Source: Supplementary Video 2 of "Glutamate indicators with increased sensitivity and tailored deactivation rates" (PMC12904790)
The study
The authors engineer variants of iGluSnFR, a cell-surface protein whose fluorescence rises when it binds glutamate, and compare two new variants (iGluSnFR4f, iGluSnFR4s) with the earlier iGluSnFR3 in cultured neurons and mouse brain.

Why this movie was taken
To compare the sensors during rhythmic sensory input. AAVs put one sensor into neurons of the VPM thalamus of wild-type mice; their axons and boutons were imaged in layer 4 of the barrel cortex (vS1), 350-400 µm deep, by adaptive-optics two-photon microscopy at 240 Hz. Mice were awake and head-fixed; 20 ms air puffs hit the whiskers at 5 Hz. Three panels, left to right: iGluSnFR3, iGluSnFR4f, iGluSnFR4s, from separate recordings. Each is the mean of 60 one-second intervals. The colour map is not explained; brighter presumably means more fluorescence. The printed clock runs from 2 to 979 ms, about 2.1 ms per movie frame, so frames may be interpolated. Clock text is red or white; red may mark puffs (unsure). No scale bar; imaged regions were 30 × 60 µm.

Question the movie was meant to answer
How does the fluorescence of each sensor in these axons behave over time during 5 Hz whisker stimulation?

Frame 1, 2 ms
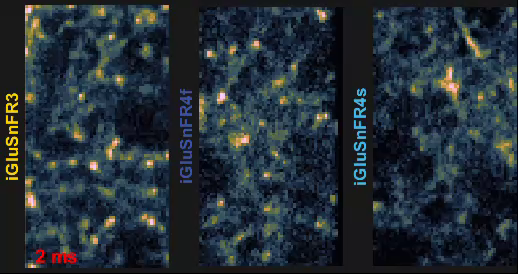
Thalamocortical axons from VPM carry whisker signals into layer 4 of barrel cortex. A deflection excites the trigeminal pathway, VPM neurons spike, and calcium entry at their boutons makes vesicles fuse and release glutamate onto cortical neurons. The glutamate spreads and dilutes within about a millisecond, and transporters, mostly astrocytic, then take it up. The sensor sits on the outer face of the axon's own membrane, so it reports glutamate at the releasing bouton and perhaps some spilling from neighbours. Its signal outlasts the free glutamate by the time the sensor takes to let go, and in simulations abundant sensor lengthens this further by buffering and rebinding glutamate (PMC7255799). So 5 Hz puffs test whether each variant resets within 200 ms or carries signal into the next cycle.

At 2 ms the axons are probably between responses: even if the red clock marks a puff, whisker input usually needs several more milliseconds to reach layer 4. Compact bright spots in the iGluSnFR3 and iGluSnFR4f axons are probably boutons, while a thin streak in the iGluSnFR4s panel looks like an axon shaft. Dark gaps are probably cell bodies, vessels or unlabelled neuropil. Resting brightness mixes sensor abundance, ambient glutamate and any residue from the preceding puff, so one frame cannot show release or rank these separately recorded sensors.

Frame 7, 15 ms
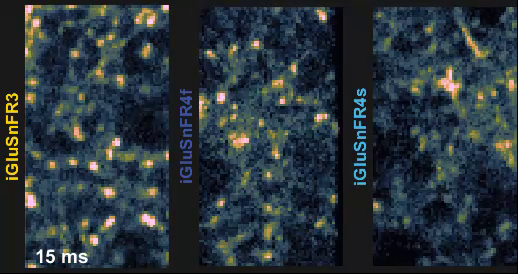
The whisker volley is now reaching layer 4, and VPM boutons are releasing glutamate in all three recordings. In the iGluSnFR3 axons, many boutons hold nearly steady until about 6 ms, then brighten from about 8 ms and more clearly by 13-15 ms. One that was barely above its surroundings becomes one of the brighter spots, and a neighbouring pair intensifies together. The field does not shift sideways, so release explains this better than tissue movement. VPM neurons of awake mice fire their first spike about 15 ms after a puff bends the whisker (PMC11978071), so a delay of this order fits a puff that began near time zero, which the clock colour does not settle.

Most iGluSnFR4f and iGluSnFR4s boutons, including the main iGluSnFR4s cluster, also rise together by 15 ms, to roughly half of their coming peak, and very few dim. Fainter signal between the spots climbs as well, probably from unresolved or out-of-focus boutons, perhaps with some spilled glutamate. Response sizes still cannot rank the sensors, because responsive boutons, expression and display scaling may differ between recordings. Each rise is also a 60-interval average, so it blends release probability, release size and timing.

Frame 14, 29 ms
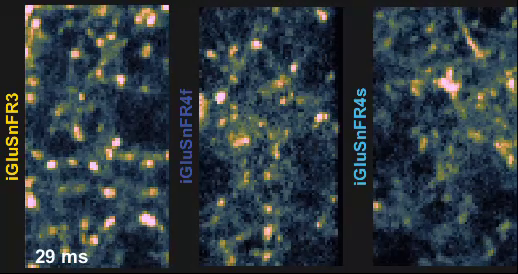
VPM boutons are at or near the height of the first response, so glutamate is probably still being released about 20 ms after the rise began. The iGluSnFR3 boutons reach a broad plateau from about 20 ms. The iGluSnFR4f and iGluSnFR4s boutons keep gaining to 29 ms, and the main iGluSnFR4s cluster is among those still building. Many boutons in each recording strengthen between 15 and 29 ms and hardly any weaken, so decay cannot yet be compared.

Released glutamate should thin out within milliseconds; in barrel cortex slices, astrocytes take it up with a time constant of about 3.5 ms (PMC6451009). The plateau therefore probably reflects sensor still holding glutamate, further release, or both. VPM first spikes after a puff scatter by about 10 ms from trial to trial in awake mice (PMC11978071), so averaging 60 intervals would by itself broaden the response.

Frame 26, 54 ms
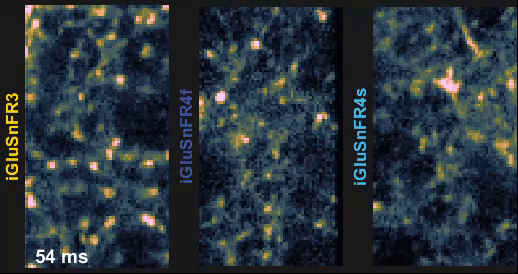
The evoked glutamate response is now receding in many axons, probably because release has slowed and sensor is shedding bound glutamate faster than it captures more. By 54 ms the iGluSnFR4f boutons keep about a quarter of their displayed rise and the iGluSnFR3 boutons about 40%, with most spots in both fields dimmer than at 29 ms. The central iGluSnFR4f cluster shrinks to a small bright core. The iGluSnFR4s boutons peak only near 35 ms and still hold about 70% of their rise, and their main cluster slightly more.

Because free glutamate should have dispersed long before this, slower unbinding by iGluSnFR4s probably explains its persistence, as its "s" may imply. Continued release or rebinding of glutamate by abundant sensor could also contribute. The brightest iGluSnFR4f bouton persists too, but it sits close to the display ceiling, which would hide its decay. So this interval already separates iGluSnFR4s from the other two, while the smaller gap between iGluSnFR3 and iGluSnFR4f needs more cycles.

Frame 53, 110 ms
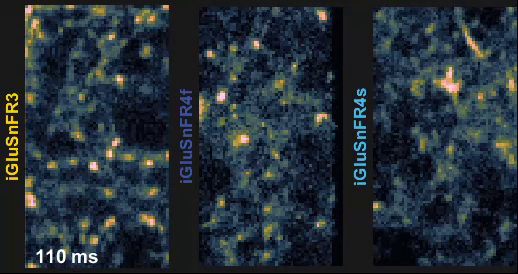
Most of the axons are settling into the quiet half of the 200 ms cycle, with little fresh evoked release and sensors shedding their remaining glutamate. The iGluSnFR4s axons lose the most here: their boutons fall from about 70% of the displayed rise at 54 ms to about a quarter at 110 ms, the main cluster falls to about a third, and the haze around them thins too. This slow, smooth decline strengthens the case for slow unbinding. The axon shaft gives back a small rise of its own but stays bright, so its brightness is mostly resting fluorescence.

The iGluSnFR3 boutons drop to about a tenth of their rise. The iGluSnFR4f boutons finish falling by about 75 ms and then sit at, or slightly below, their pre-puff level. The central cluster overshoots downward near 60-70 ms and then recovers, so its return is not good evidence for late release. A small ripple near 60 Hz, probably electrical, runs through all three recordings and stays in step with 5 Hz puffs, so it survives averaging and can mimic brief local changes.

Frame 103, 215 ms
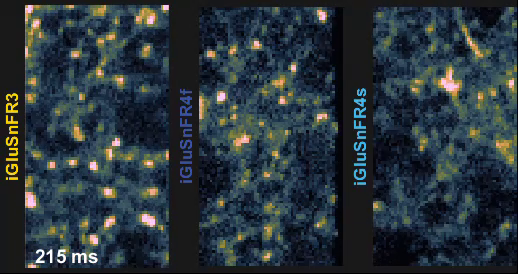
The VPM axons now release glutamate in response to a second whisker puff. Few boutons show a shared rise through 198 ms, yet by 215 ms about three quarters of the iGluSnFR3 boutons brighten together, including several along one row and a pair farther away, while the probable shaft between boutons changes less. This comes about 200 ms after the first rise, so release is following the 5 Hz input, and puffs starting near 0 and 200 ms become more likely.

More than half of the iGluSnFR4f boutons strengthen together as well and none clearly weakens, so this sensor follows the second volley as plainly as the first. Its boutons had changed little as a group since 110 ms.

The main iGluSnFR4s cluster loses brightness from 110 to about 163 ms, stays lower to 198 ms, then refills by 215 ms. Its earlier brightness was therefore partly evoked signal, which supports slow unbinding, though prolonged release remains possible. Without an unstimulated baseline, the brightness left at 198 ms cannot be divided into carryover and resting fluorescence.

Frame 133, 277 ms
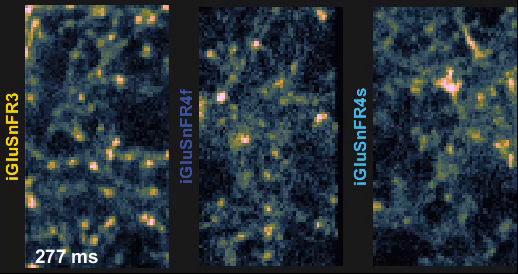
Evoked release from the VPM boutons peaks and then wanes after the second puff, and the sensors again unload glutamate at different speeds. The iGluSnFR4f boutons plateau from about 220 to 235 ms, keep roughly a quarter of their displayed rise at 256 ms and almost none by 277 ms. Two bright boutons peak later, near 235 ms, and stay bright longer, perhaps because of later release or because the display ceiling hides their fall. The central cluster shrinks to a small core, as it did at a similar phase of the first cycle, so a chance focus shift now explains that fall less well.

The iGluSnFR3 boutons fall from their peak before 246 ms and keep about 15% of their rise at 277 ms, so this sensor also clears most of its signal within the cycle, with a slightly longer tail. The iGluSnFR4s boutons are still at about 90% at 246 ms and about half by 277 ms, and their main cluster has lost roughly 40%. This repeat supports slower unbinding by iGluSnFR4s, although ongoing release also shapes the fall, so these are not pure unbinding times.

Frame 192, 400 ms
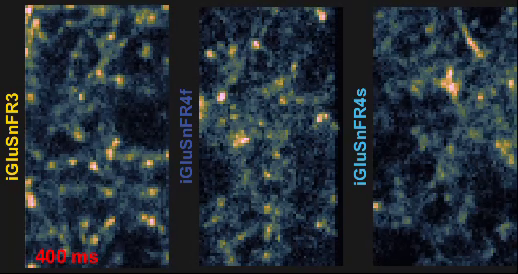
The VPM boutons are back in the quiet part of the cycle, with little sign of new collective release. The iGluSnFR4s axons are unloading the second half of their displayed rise: the main cluster, most other boutons and the surrounding haze keep dimming, with about a fifth left at 335 ms and very little by 400 ms. Loss continuing this long after the puff again fits slow unbinding. The axon shaft dims slightly with them but stays bright, as expected of mostly resting fluorescence. Some iGluSnFR3 boutons also fade modestly, but many hold steady.

The iGluSnFR4f boutons rise and fall in similar numbers, as expected if their evoked signal had gone by 277 ms. One bouton above and beside the central cluster is an exception: it sinks below its pre-puff brightness after the response, then slowly recovers from about 280 ms, much as it did from about 100 ms in the first cycle.

The clock is red again at 400 ms, as it was at 2-8 and 200-208 ms, when 5 Hz puffs are due, so red probably marks puffs. No shared rise has begun, consistent with the whisker-to-cortex delay.

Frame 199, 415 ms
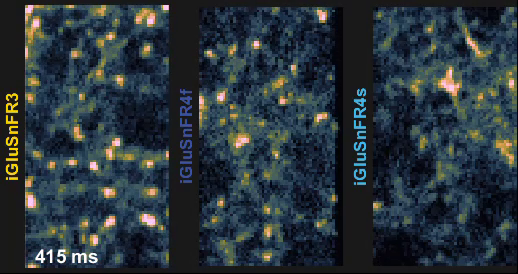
The whisker volley has reached layer 4 again, and VPM boutons are releasing glutamate for the third time in this window. The iGluSnFR3 boutons hold nearly steady to 404 ms, then brighten clearly by 410 ms. One faint bouton becomes bright, and a neighbouring pair intensifies until it almost merges, while the probable shaft changes much less. This delay matches the first cycle, as expected if whisker input drives release through the same fast pathway each time.

The iGluSnFR4s cluster also refills by 410-415 ms, along with many other boutons. Its slowness therefore appears mainly in the fall: glutamate capture is not obviously delayed, and some sensor can still respond despite possible carryover. The iGluSnFR4f boutons rise as a group too, to a little under half of their coming peak, though the weaker ones are hard to tell from flicker individually.

The clock is white by 410 ms, so red probably marks puff onset rather than the full 20 ms. Puffs before this averaged window may have already depressed these synapses, so the repeated response cannot exclude adaptation.

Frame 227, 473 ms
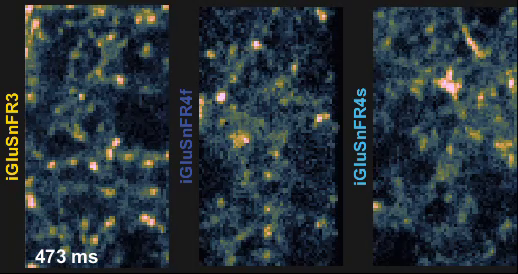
The third release volley is ending at the VPM boutons, and the sensors are shedding glutamate on different schedules. Neighbouring iGluSnFR3 boutons differ too: one below the main row peaks by about 425 ms and is much dimmer by 444 ms, while another on the row strengthens to 425-433 ms before fading. The merged pair separates again by 473 ms. Because these boutons carry the same sensor, the spread probably reflects differences in release timing, release amount or local clearance, so a bouton's decay is not a pure readout of unbinding.

The iGluSnFR4f boutons fall as a group and have essentially no evoked signal left at 473 ms, when iGluSnFR3 keeps nearly 20% of its displayed rise. The central cluster dims for a third time at this phase, which makes chance movement an even poorer explanation. One larger bouton strengthens to about 433 ms and remains bright, close to the display ceiling. The iGluSnFR4s boutons peak near 435 ms and still hold about 60% at 473 ms, their main cluster about 70%, so its slow fall now repeats across three cycles.

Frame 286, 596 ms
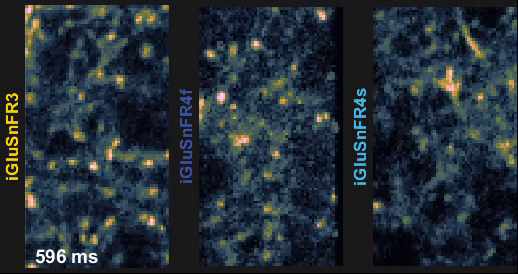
The VPM boutons are between volleys, and the slowest changes are again in the iGluSnFR4s axons. Their boutons fall smoothly from about 60% of the displayed rise at 473 ms to about 40% at 494 ms and almost nothing by 575-596 ms, with the main cluster following and its broad bright core thinning. The surrounding haze fades too, and the axon shaft returns a small rise of its own while remaining visible. Since this fall is followed by refilling in every cycle so far, bleaching explains it poorly, and the field does not shift sideways. With little sign of new release, sensor slowly letting go of glutamate fits best, and the fall takes up most of the cycle for a third time.

Several iGluSnFR3 boutons, including the formerly merged pair, lose a little more signal, but many hold steady. The iGluSnFR4f boutons flicker up and down in similar numbers, as if already near their resting level, and the central cluster shows no sustained rebound. One bouton above and beside it again recovers after dipping below its pre-puff brightness near 475 ms.

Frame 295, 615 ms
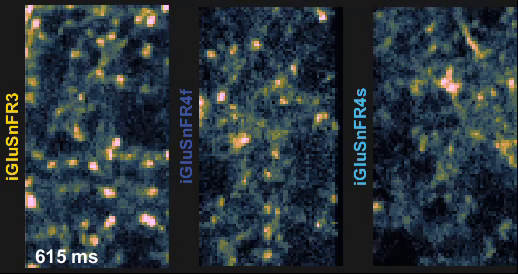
The VPM boutons answer a fourth puff with another synchronized release of glutamate. The iGluSnFR3 boutons hold nearly steady through about 602 ms, strengthen by 606-610 ms and then brighten sharply by 615 ms. The previously merged pair fuses again and a dim bouton near it becomes bright, while the shaft between boutons changes much less. Some neighbouring boutons gain little, either because release or sensor capture differs from site to site, or because they were already near the display ceiling.

The iGluSnFR4s cluster refills from its weaker late-cycle core by about 608-610 ms, and many other boutons strengthen by 615 ms. The sensor had therefore recovered enough to register new release, even though its fall fills most of each cycle.

About half of the iGluSnFR4f boutons strengthen together and almost none weakens, which puts the group at about half of its coming peak, like iGluSnFR4s. So the fast variant registers the volley at about the same time as the slow one, and differs mainly in how soon it lets the signal go.

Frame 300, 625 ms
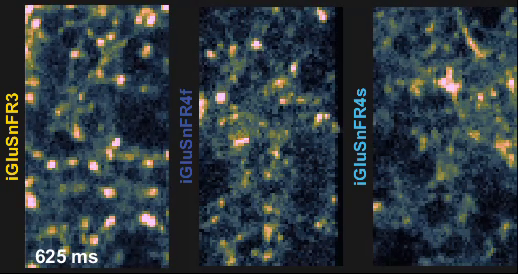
The fourth volley is still building in many VPM axons about 25 ms after the puff, so glutamate is probably still being released, or spike timing varies enough to spread the averaged rise. The iGluSnFR3 boutons that led the response stay bright, while others catch up: one on the main row goes from modest to very bright by about 619-625 ms, and a few farther away also strengthen. It lagged its neighbours in the earlier cycles as well, so the lag belongs to that bouton and is not chance.

About half of the iGluSnFR4f boutons gain signal and none clearly loses it. One compact bouton becomes uniformly bright, and the central cluster forms a narrow, brighter core. Two of the brightest boutons are consistently late, peaking near 35 ms after the puff against about 28 ms for the typical bouton, but another equally bright one is early, so lateness does not simply follow brightness.

The iGluSnFR4s cluster stays bright, and more than half of the boutons around it gain signal, so its decay has not begun.

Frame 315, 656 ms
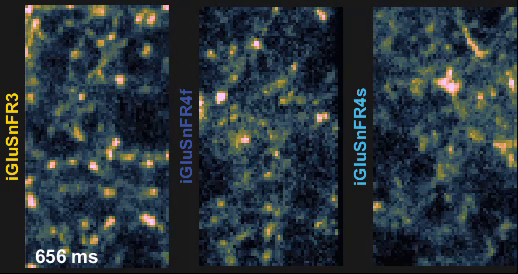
Release from the VPM boutons is probably tapering off after the fourth puff, so the sensors are losing glutamate faster than they capture it. The iGluSnFR4f boutons stay near their peak to about 635 ms, then drop to roughly a quarter of the displayed rise by 656 ms. The central cluster contracts from a bright bar to a small core, its fourth fall at this phase, so this is a puff-linked response. Boutons fade at different times, perhaps because release is more spread at some sites or several boutons overlap.

Most iGluSnFR3 boutons also dim, including two on or near the main row, and the group keeps about 40% of its rise. The early fall is therefore not unique to iGluSnFR4f. At matching phases, iGluSnFR4f has again shed somewhat more of its signal than iGluSnFR3, so a modest difference in speed is emerging, although expression and release may differ between these recordings.

The iGluSnFR4s boutons reach their peak near 636 ms and still hold about 75% at 656 ms, again consistent with slow unbinding.

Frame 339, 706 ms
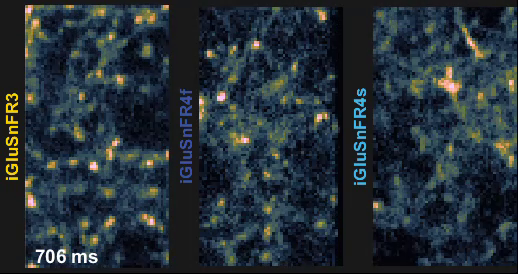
The VPM boutons are moving into their quiet phase, and what changes now is mainly sensor giving up glutamate captured earlier. In the iGluSnFR4s axons, this is the steepest part of the fall: the boutons go from about 75% of the displayed rise at 656 ms to about 60% at 673 ms and under 30% at 706 ms. The main cluster keeps pace and ends near a third, the haze fades too, and the axon shaft loses only its own small rise. This is the fourth time that most of the fall has come well past 50 ms after a puff.

The iGluSnFR3 boutons also keep dimming, including an isolated one above the main row and several along it, from about 40% to under 10%. Its clearance therefore has a tail, perhaps from late release, moderately slow unbinding, or both.

The iGluSnFR4f boutons lose their last quarter by about 670 ms, when iGluSnFR3 still holds nearly 20%, and then dip slightly below their late-cycle level. The central cluster shows no rebound, so this cycle gives little support for late release there.

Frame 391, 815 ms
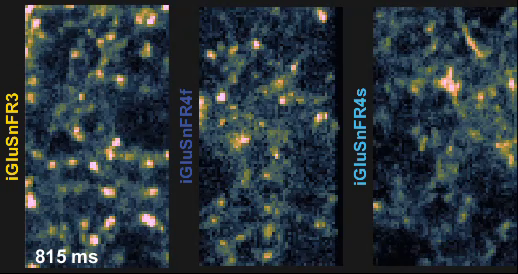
The VPM boutons finish their fourth quiet phase and, about 15 ms after a fifth puff was due, release glutamate together again. The iGluSnFR3 boutons change little from 725 to 796 ms, so most of their evoked signal had cleared. By 815 ms the pair has merged again, and two dim boutons below the main row and one farther down become bright. Boutons on the row that were already bright gain less, perhaps from weaker release or the display ceiling. The response shows no obvious weakening across the five puffs, though these synapses may have adapted before this averaged window.

The iGluSnFR4s cluster loses more of its core between about 742 and 796 ms, then regains brightness by 815 ms. Slow decay therefore spares room for a new response, but how much signal carries over remains unknown.

About half of the iGluSnFR4f boutons strengthen together, one near the upper middle clearly, and the central cluster broadens. One bouton above and beside the cluster had already begun to brighten before the puff, as it recovered from its dip after the previous response.

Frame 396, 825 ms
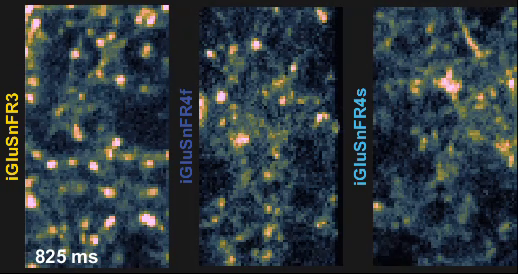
The fifth volley is still unfolding 25 ms after the puff, with many VPM boutons still gaining glutamate signal and a few at or past their peak. Half of the iGluSnFR4f boutons strengthen: the central cluster grows from a patchy glow into a solid bright bar by about 819-821 ms, and a large compact bouton broadens. One small bouton beside and below the cluster peaks near 819 ms and drops within about 6 ms, but the group stays near its peak and that bouton does not drop at this point in the other cycles. It therefore says little about how fast the sensor unbinds.

Several iGluSnFR3 boutons far above the main row and one on it also catch up, while one low in the field is already a little past its peak. The lower member of the merged pair holds its brightness. The iGluSnFR4s cluster fills out by about 819 ms and keeps most of that gain, and many neighbours strengthen. Its rise therefore takes only milliseconds, in contrast to the fall seen in earlier cycles.

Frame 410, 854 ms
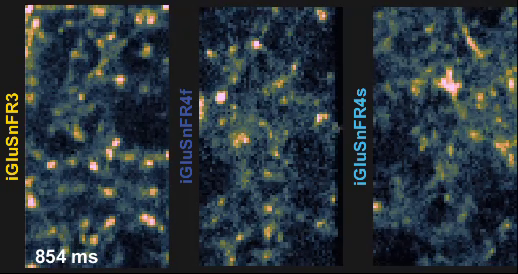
Release from the VPM boutons is probably subsiding after the fifth volley, and individual boutons lose their glutamate signal at different times. As a group the iGluSnFR4f boutons keep about three quarters of their displayed rise at 840 ms and less than a quarter at 854 ms. A compact bouton above and beside the central cluster is ahead of the rest, having fallen most of the way by about 840 ms. The cluster breaks from a solid bar into a patchy, weaker core, its fifth fall at this phase. Since these boutons share one sensor, the stagger probably reflects release timing or local clearance.

Most iGluSnFR3 boutons fade too, to about 40% of their rise: one far above the main row goes from very bright to faint, with most of the loss after about 840 ms. Others on the row persist.

The iGluSnFR4s boutons peak near 837 ms and still hold about 75% at 854 ms, and the main cluster 80%, so its delayed fall now recurs in all five cycles, making slow unbinding more likely than chance late release.

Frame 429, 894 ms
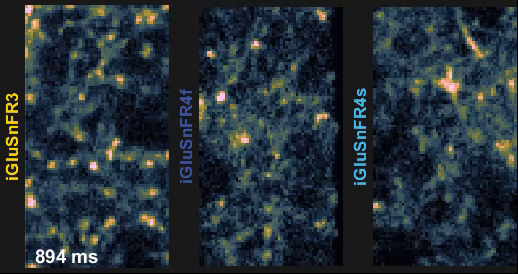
The VPM boutons are entering their fifth quiet phase, and the slow sensor is again losing most of its signal after most evoked release has probably ended. In the iGluSnFR4s axons, the boutons fall from about 75% of the displayed rise at 854 ms to about 40% at 881 ms and under 30% at 894 ms. The main cluster falls to about a third, and the haze fades with it. The axon shaft keeps most of its brightness, losing only its own small evoked rise, so slow unbinding explains this better than defocus.

The iGluSnFR3 boutons also dim, including one above the main row and some below it, from about 40% to about 10%, which repeats the tail seen after the fourth puff.

The iGluSnFR4f boutons lose their last evoked signal within about 20 ms, and as a group they then sit slightly below their late-cycle level. A bouton above and beside the central cluster stays well below its pre-puff brightness. The cluster merely regains its resting brightness after its fall, so there is little sign of late release there.

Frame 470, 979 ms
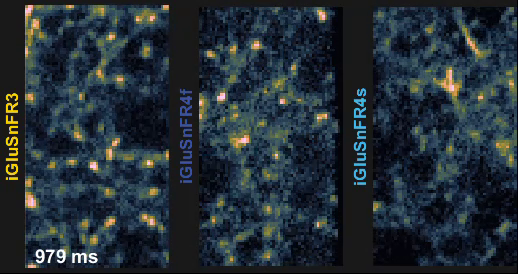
The VPM boutons end the window in their fifth quiet phase, with no shared release, and the iGluSnFR4s axons again change most consistently. Their boutons fall from nearly 30% of the displayed rise at 894 ms to about 10% at 935 ms and close to their late-cycle floor by 979 ms, while the main cluster thins and the haze fades. A loss lasting this long after the puff fits slow unbinding, so some signal probably carries into the next cycle. Most iGluSnFR3 boutons hold nearly steady with slight dimming, so their tail is largely over.

Most iGluSnFR4f boutons flicker near rest, but one above and beside the central cluster brightens from about 935 ms. It did this late in the earlier cycles too, each time after sinking below its pre-puff level, so a recurring recovery explains it better than isolated spontaneous release. Perhaps VPM firing pauses after each response and background release then resumes, though slight focal movement is possible.

Across five cycles, all three sensors follow 5 Hz input. iGluSnFR4s holds signal far longest, and iGluSnFR4f clears somewhat sooner than iGluSnFR3, which has a longer tail.

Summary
VPM axons carry whisker input into layer 4, where their boutons release glutamate that a sensor on the axon surface captures. Released glutamate should disperse within milliseconds, so a longer signal reflects slow unbinding, rebinding to abundant sensor (PMC7255799), further release, or averaging of jittered responses.

The boutons responded five times, with shared rises visible by about 8-15, 215, 410, 608-615 and 815 ms, consistent with puffs starting near 0, 200, 400, 600 and 800 ms. The fields did not shift sideways, which favours release over lateral movement. Probable axon shafts and the haze between boutons rose too, but less, probably from unresolved boutons or spilled glutamate. The signal peaked about 23 ms after a puff with iGluSnFR3, 31 ms with iGluSnFR4f and 35 ms with iGluSnFR4s.

The sensors then parted. About 57-74 ms after a puff, boutons kept about 26% of their displayed rise with iGluSnFR3, 8% with iGluSnFR4f and 67% with iGluSnFR4s, in the same order in every cycle. iGluSnFR4s then fell smoothly through the quiet phase. Responses showed no obvious weakening, but averaging 60 intervals could hide earlier adaptation.

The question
The movie largely answers it. All three sensors follow 5 Hz input: many boutons are brighter at 215 ms than at 2, 596 or 979 ms. iGluSnFR4f is back at rest by about 75 ms after a puff, iGluSnFR3 keeps a small tail to about 100 ms, and iGluSnFR4s takes most of the cycle, with about half its rise left at 277 ms and under a third at 706 ms. Its fall fits an exponential of roughly 70 ms, which would leave about a tenth of the signal at the next puff. That extrapolation assumes a fixed floor, as no unstimulated baseline is shown.

Similar late-cycle brightness shows no progressive build-up within the averaged second. The iGluSnFR4s difference is large, and the companion culture movie agrees: single release events there fade about two to three times more slowly with iGluSnFR4s than with either other sensor. The iGluSnFR3-iGluSnFR4f difference is modest. Separate recordings, expression and an unexplained display scale mean the fractions are approximate and the decays are not pure unbinding rates. A ripple near 60 Hz, in step with the puffs, accounts for much of the brief flicker.

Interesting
First, iGluSnFR3 boutons differ sharply in response: one in the upper field is nearly invisible at 2, 596 and 706 ms but bright at 215 ms, while others stay bright throughout. Release probability or whisker tuning may differ, though sensor abundance or display saturation could contribute. I am confident of the difference, less of its cause. Single-whisker stimulation with quantified single trials would test it.

Second, boutons carrying the same sensor peak and fade at slightly different times, and with iGluSnFR3 and iGluSnFR4f each bouton tends to keep its timing from cycle to cycle. Brightness does not predict it. The spread is only several milliseconds around the peak, and earlier work found no lag differences among thalamocortical boutons (PMC10250197). Release timing, clearance or overlapping boutons could explain it; my confidence is moderate. Faster line scans with axonal calcium imaging, then blocking glutamate uptake, could separate these.

Third, some iGluSnFR4f boutons dip below their pre-puff level after each response and then recover, most clearly one above and beside the central cluster. The reticular nucleus inhibits VPM (PMC7906041), so a pause in firing could briefly lower background release, and only a fast sensor might show it. A small puff-locked focus shift is possible, and my confidence is low to moderate. Recording VPM spikes and whisking, with a glutamate-insensitive control sensor, would test it.

